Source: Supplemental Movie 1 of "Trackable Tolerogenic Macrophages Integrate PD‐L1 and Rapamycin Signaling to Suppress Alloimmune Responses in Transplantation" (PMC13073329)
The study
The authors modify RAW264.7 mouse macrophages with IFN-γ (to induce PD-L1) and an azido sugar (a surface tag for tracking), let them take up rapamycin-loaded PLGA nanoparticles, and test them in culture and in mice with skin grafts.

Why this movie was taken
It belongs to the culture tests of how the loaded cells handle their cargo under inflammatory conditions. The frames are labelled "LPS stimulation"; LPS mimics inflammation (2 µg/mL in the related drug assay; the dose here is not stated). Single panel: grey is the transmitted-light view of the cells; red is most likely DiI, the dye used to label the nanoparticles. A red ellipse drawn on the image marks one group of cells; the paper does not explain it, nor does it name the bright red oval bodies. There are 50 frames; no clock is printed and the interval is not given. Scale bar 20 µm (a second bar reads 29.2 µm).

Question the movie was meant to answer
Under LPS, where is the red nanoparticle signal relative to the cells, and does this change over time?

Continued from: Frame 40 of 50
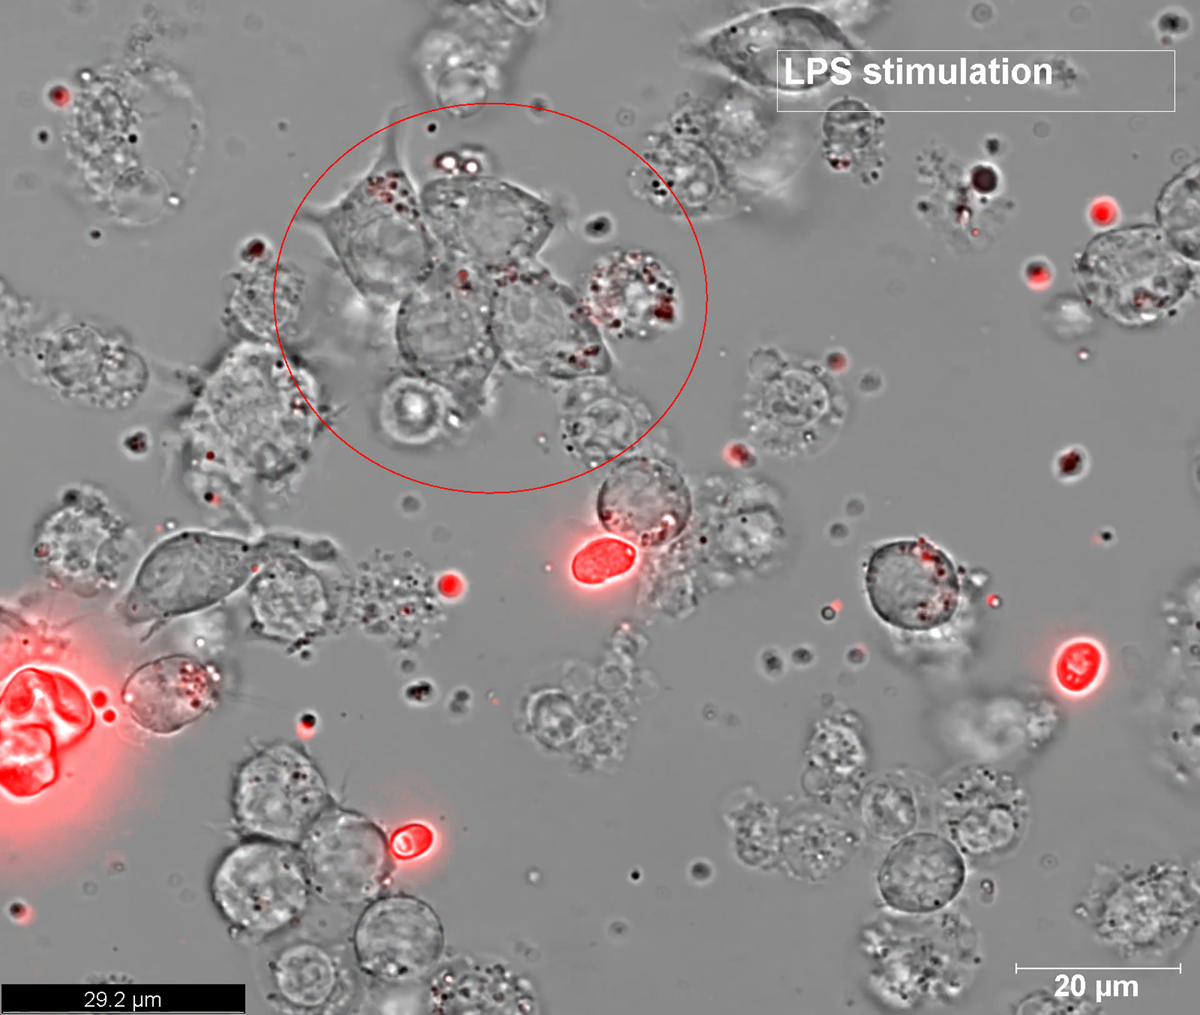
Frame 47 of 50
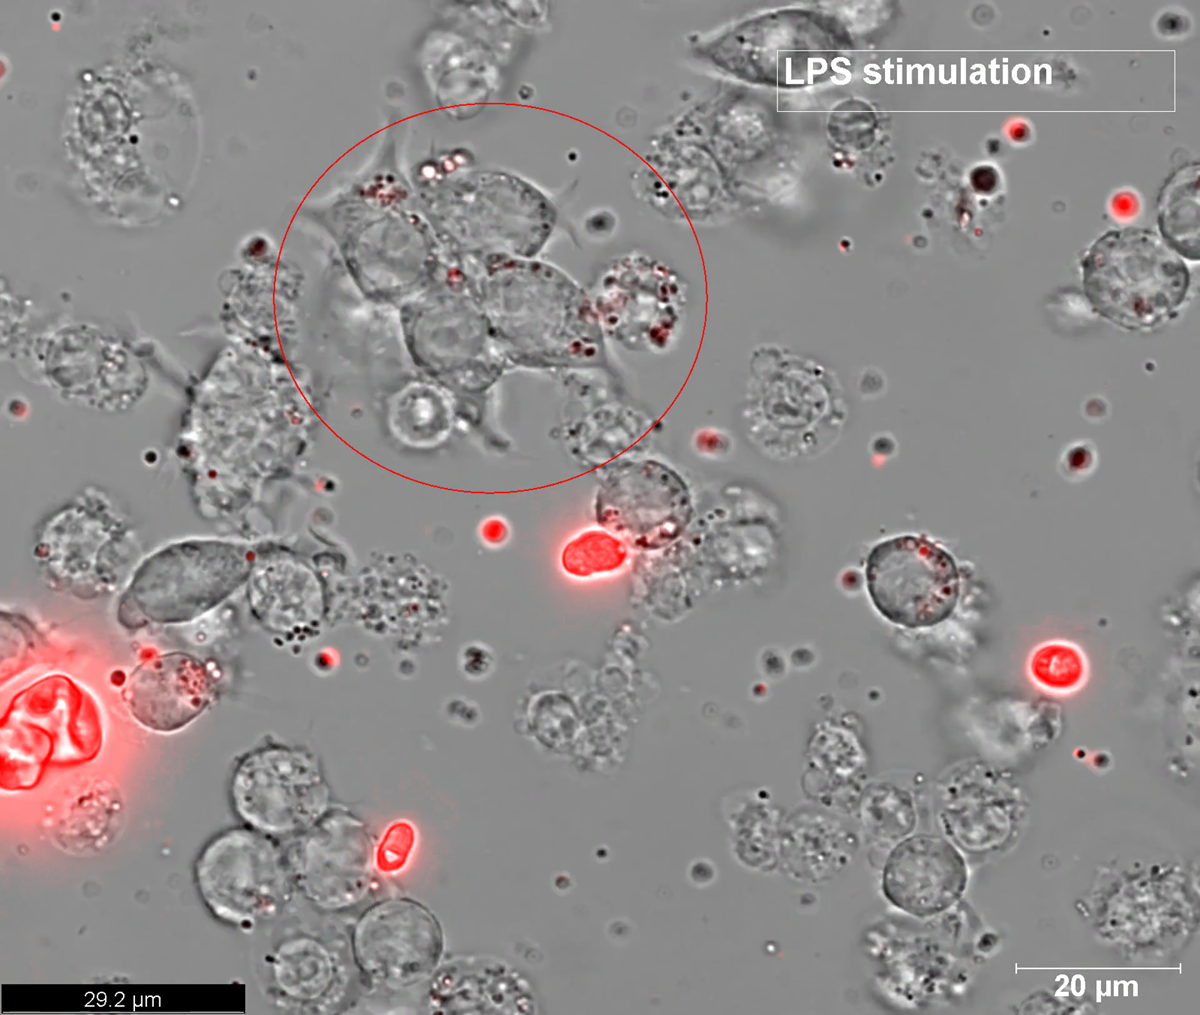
The ellipse macrophages re-close the gap they had opened, and their cargo moves with them. The lower right cell broadens again and presses against the upper right cell, which keeps a blunt outer corner with fine threads, probably retraction fibres left where adhesions still hold. The lower left cell meanwhile lengthens a narrow downward tail past the bright refractile cell beside it. DiI puncta stay near the upper left cell's tip and in two groups in the lower right cell, at the corner facing the ellipse cells' junction and at the lower outer corner, as expected for vesicle-bound storage. The bright punctum at the junction shifts about 1 µm as the cells press together. The lower right cell still abuts the ragged loaded cell, so label at that contact, now partly diffuse, cannot be assigned to either; I see no transfer or engulfment.

The elongated cell's blunt process thins to a curled thread, so that extension was also brief.

A granular, label-speckled cell, probably dying or dead, appears beside the lobed mass by frame 45. It probably drifted or settled in, showing that new label can arrive with loose cells. Spherules still shift around the oval loaded macrophage, whose own puncta persist. Visible retention does not rule out release of unlabelled rapamycin.

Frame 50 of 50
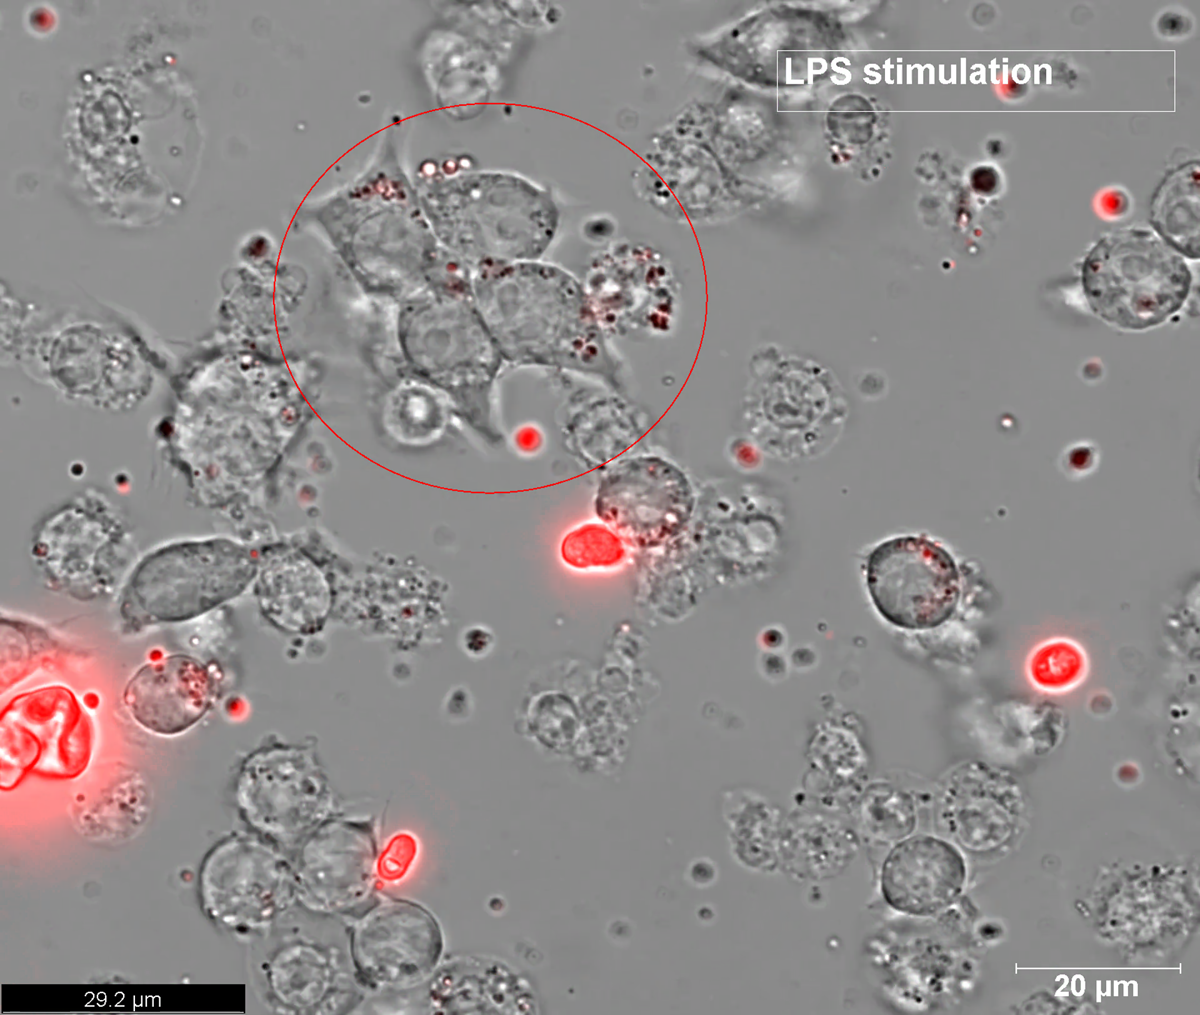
Within the ellipse, the macrophages are spreading again while their cargo stays grouped. The upper left cell broadens into an angular sheet, the lower left cell sharpens its downward tail, and the lower right cell draws out a thin lower corner; DiI puncta remain below the upper left cell's tip and beside the lower right cell's corner. The upper right cell loses its fine outer threads, and the elongated cell's curled thread is drawn back by frame 50, probably as remaining adhesions let go.

A bright spherule drifts from open medium to beside the lower left cell's tail, and another reaches the oval loaded cell. Seen only at the end, both could pass for released cargo. The trio's nearest cell forms a pointed corner beside the oval body, perhaps probing it, without engulfing it.

Across the movie, most visible cargo stays cell-associated and punctate, with no clear exit. Untreated cells in a companion movie also keep punctate cargo, reshape and sit among free labelled spherules, so none of these features is specific to LPS. Those are different cells in a denser field, and without a time scale, slow or unlabelled drug release remains untested.

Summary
RAW264.7 macrophages take particles into endosomes and phagosomes, and LPS is known to drive macrophage spreading and actin remodelling [PMC4010488]. Here, living macrophages kept reshaping while most of their DiI-labelled cargo stayed grouped in puncta, as expected for vesicles. In the ellipse, the upper cells became angular by frame 8, but the upper right cell rounded by frame 15 and regained corners by frame 29. The lower right cell withdrew by frame 40, opening a gap, then re-closed it by frame 47. Such reversible, unsynchronised changes probably reflect local actin protrusion, adhesion and myosin contraction. Cargo was also moved locally: one bright punctum travelled nearly 9 µm to the ellipse cells' junction by frame 22 and stayed near it, and the lower right cell's puncta split into a rim group and a corner group by frame 29. Puncta stayed near the upper left cell's tip, and on one side of the filopodia-bearing cell, through frame 50. Outside, labelled spherules drifted, and some lodged against cells. The ragged, probably dying cell kept its label, which became partly diffuse by frame 36. Frame intervals are unknown, so rates cannot be given.

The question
The movie answers partly. From frame 1 to frame 50, much of the DiI lies in discrete puncta within macrophage outlines, usually clustered to one side, while separate label sits on free spherules and bright bodies. Positions change locally, but I see no wholesale redistribution, no clear exit and no rise in the number of small bright spots. The field's total label grows mainly because a bright lobed mass drifts in. Frames 1, 15, 29, 40 and 50 show this best. In the companion untreated movie, cells also hold punctate cargo, reshape to a similar degree and have free labelled spherules nearby, so these features are not specific to LPS. That field is denser and shows different cells, so a modest LPS effect on release cannot be judged. Weak efflux would be unsurprising, since RAW264.7 cells are reported to expel other nanoparticles only partly [PMC12348891]. Single-plane imaging cannot prove internalisation, and DiI does not report rapamycin.

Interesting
1. Labelled spherules gather at the upper right ellipse cell's outer edge: a blurred body in frame 15, a glow by frame 23, two sharp spherules by frame 28, about three by frame 50. Faint label lay over the same side of the cell from frame 14, so expulsion is possible, but settling into focus and surface capture are likelier. Persistence is clear; origin is uncertain. Test with fast z-stacks, a membrane dye and an outside-only quencher.

2. One bright punctum moves along the upper left cell's inner edge to the ellipse cells' junction, about 4 µm by frame 8 and nearly 9 µm by frame 22, then stops. The movement is clear; vesicle transport is moderately likely, with carriage by the moving edge or on the surface as alternatives. Test with lysosome and membrane markers, and with microtubule disruption.

3. Bright oval bodies stay beside macrophages from frames 1 to 50 without engulfment, some looking two-lobed. They could be particle aggregates, stained cell fragments or yeast-like contaminants, perhaps tethered. Persistent contact is clear; identity is very uncertain. Test with DNA and chitin stains, culture, and particle-only controls.

